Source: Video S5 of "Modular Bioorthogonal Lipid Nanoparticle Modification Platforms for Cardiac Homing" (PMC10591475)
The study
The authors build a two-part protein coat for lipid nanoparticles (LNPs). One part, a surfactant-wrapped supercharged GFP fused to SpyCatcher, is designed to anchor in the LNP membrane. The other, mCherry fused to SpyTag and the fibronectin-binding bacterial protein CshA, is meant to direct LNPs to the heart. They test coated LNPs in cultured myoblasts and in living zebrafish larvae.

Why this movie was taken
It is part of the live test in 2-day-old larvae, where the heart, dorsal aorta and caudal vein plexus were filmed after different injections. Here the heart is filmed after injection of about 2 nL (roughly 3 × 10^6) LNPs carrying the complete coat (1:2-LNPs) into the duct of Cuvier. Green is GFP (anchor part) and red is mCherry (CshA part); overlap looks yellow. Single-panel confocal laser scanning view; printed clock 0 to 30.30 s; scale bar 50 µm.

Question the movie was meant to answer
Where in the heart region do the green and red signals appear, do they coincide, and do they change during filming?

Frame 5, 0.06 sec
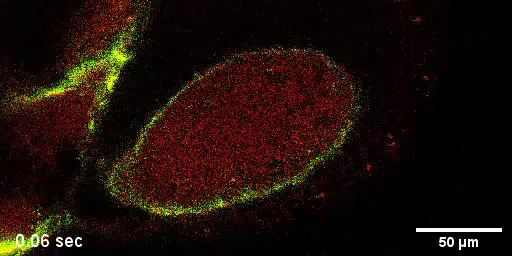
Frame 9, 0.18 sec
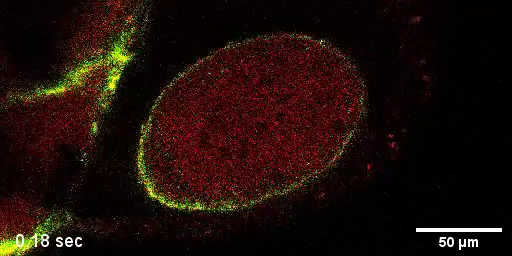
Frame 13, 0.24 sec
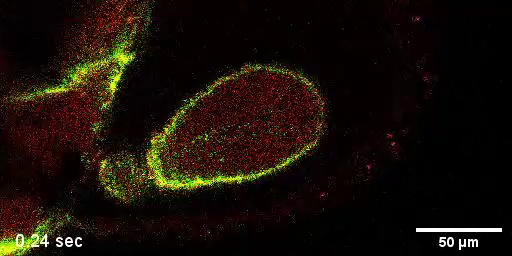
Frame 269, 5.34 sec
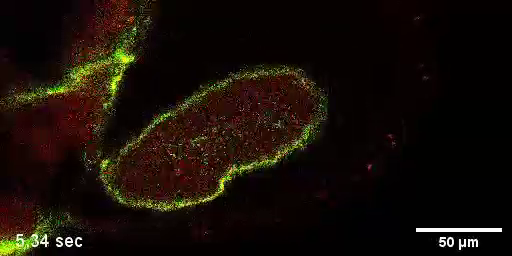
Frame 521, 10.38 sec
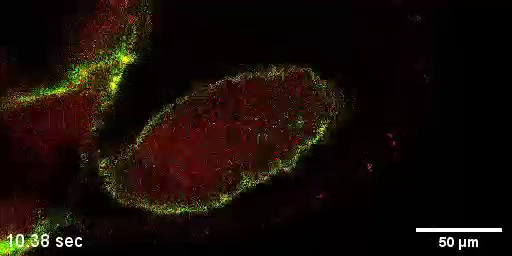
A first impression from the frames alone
A dim margin inside the wall becomes more distinct as filming continues, as if fading separates held protein from renewed blood protein. Frames: in early filled chambers (frames 5, 9) mCherry reaches almost to the rim. Later (frames 997, 1257, 1300, 1343) a darker margin about 8-15 µm wide separates blood from rim. The notes put its mCherry at about 87% of the blood level in the first 3 s and 70% in the last 10 s, while blood in the full chamber lost only about 6%. Inference: protein in the margin is exchanged slowly and bleaches in place, while flow renews blood protein. Coat protein, or at least the mCherry part, may therefore already lie within cardiac jelly or inner lining. Blur from the fading rim, oblique section and increasing video compression are alternatives.

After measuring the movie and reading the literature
Injected red protein sits in the heart wall
In all four zebrafish hearts examined with red injected protein, a layer between the outer heart wall and the blood starts about 80-90% as bright as the blood and then dims over 30 seconds while the blood stays bright, as expected if red protein had entered the wall and was only slowly replaced there.

Two decisive tests are missing and cannot be run on these movies: a marker for the layer, and patch bleaching in a stopped heart. The identity of the layer and bleaching as the cause are therefore inferred.

A 2-day zebrafish heart has muscle outside, endocardium inside and cardiac jelly between. In Video S5 a green and red rim surrounds blood containing mCherry. The first reader saw a margin between them become distinct. It is real: from the first to the last seconds, red 5-8 um inside the rim falls relative to blood in 5 of 5 sectors, typically from about 0.8 to 0.65, least on the right (0.89 to 0.81). The rim stays in place. A fixed central box keeps 92-96% of its red when the chamber is filled and 68-70% when it is emptied. Sharp frames agree, so compression is not the cause.

The same zone fades faster than lumen at filled phases in 4 of 4 mCherry hearts, using masks drawn from one half of the frames and measured in the other. Fixed boxes separate emptied from filled phases in 3 of 3 hearts tested by bootstrap. The effect is small with 1:3-LNPs and plain in both protein-only movies. Two of the four hearts had no CshA, so the targeting part is not required.

My reading is that mCherry protein entered a slowly exchanged wall compartment and bleaches there while blood is renewed. Jelly is the best candidate, because the fading zone seems to fill the emptied S5 chamber, as jelly is known to do (PMC6463132).

Several measurements limit this. Fading slows, and in file 017 is not distinguishable from zero after 10 s, so some exchange is possible. Pericardial signal fades too. In file 015 one box does not fade at one emptied phase. Blood-cell shadows are scarcer in the zone at calm phases of three hearts, but not in S5, where the measure goes the opposite way. Rim blur accounts for much of the S5 loss on the right and lower left. GFP in the emptied S5 chamber also fades, unexplained. There is one heart per condition.

The paper reports colocalization and retention and shows stills; Figure 6 and Figure S27 contain no margin or fading data. Searches found no report of injected protein in cardiac jelly. What remains new is the slowly renewed red wall zone in all four hearts, which cautions against reading all red 'in the heart' as homing.

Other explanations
1. Rim blur plus blood, calibrated with GFP. Predicted against observed late red: left 53.2/45.6, bottom 48.1/41.3, top 46.3/39.1, lower left 44.7/40.4, right 56.1/53.7. It explains much of the loss in the right and lower-left sectors, but 5 of 5 sectors fall below prediction. The bands in 015 and 017 have no bright rim. As sole cause about 0.05.
2. Slow or residual blood at the wall. Against: fading over about 110 beats in S5, sharp smooth border in 015 and 017, fewer cell shadows in 3 hearts. For: the S5 shadow test went the wrong way (probably rim motion and noise; not proved), and fading slows. About 0.1.
3. Oblique section through wall. May widen the taper margin; still requires red protein in wall tissue. About 0.05 as sole cause.
4. Compression, focus or drift. Sharp frames unchanged, rim stable, adjacent blood stable. About 0.02.
5. Protein within endocardial or muscle cells, or bound to their surfaces, instead of jelly. Not excluded. About 0.2.
6. Washout rather than bleaching. Not excluded; static wall also fades (22.3 to 16.5). About 0.07.
The percentages are my judgement and overlap.

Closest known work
Nearest: PMC6463132 (opened, passages), review of cardiac jelly; jelly is thickest at end-systole and fills the space so the endocardial lumen can close. Same geometry; mainly chick; no injected tracer or bleaching in passages read.
PMC11778784 (opened, passages): zebrafish heart matrix volume rises to 50 hpf, mostly atrial; tissue reporters, not tracer.
PMC8752364 (opened, passages): atrial matrix width at 50 hpf and Hapln1a; no tracer in passages read.
PMC11266798 (opened, passages): contraction remodels cardiac matrix; stopped hearts; no tracer.
Left as new: injected mCherry proteins giving 80-90% of blood brightness in a wall zone of 4 of 4 beating hearts, and its separation from blood by fading during ordinary scanning. Searches in checks gave no match, but cover open-access titles and abstracts only.

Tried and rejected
Threshold segmentation took in pericardial haze. Rim tracing failed at some emptied phases, so fixed boxes were used. Masks in checks were chosen by fading, hence circular; they are replaced by held-out masks. Those masks are uninformative at emptied phases and in fast-moving phases with large errors (017 phase 6, -0.0102+-0.0064; 015 phase 5 has no early value). The earlier claim that cell shadows are 4-20 times rarer is withdrawn: held-out figures are about 3-10 times at calm phases of 3 hearts, and opposite in S5. The earlier claim that only the rim is specific to the full coat is withdrawn as a conclusion: I saw the rim in 1 of 4 mCherry hearts, one heart per condition.

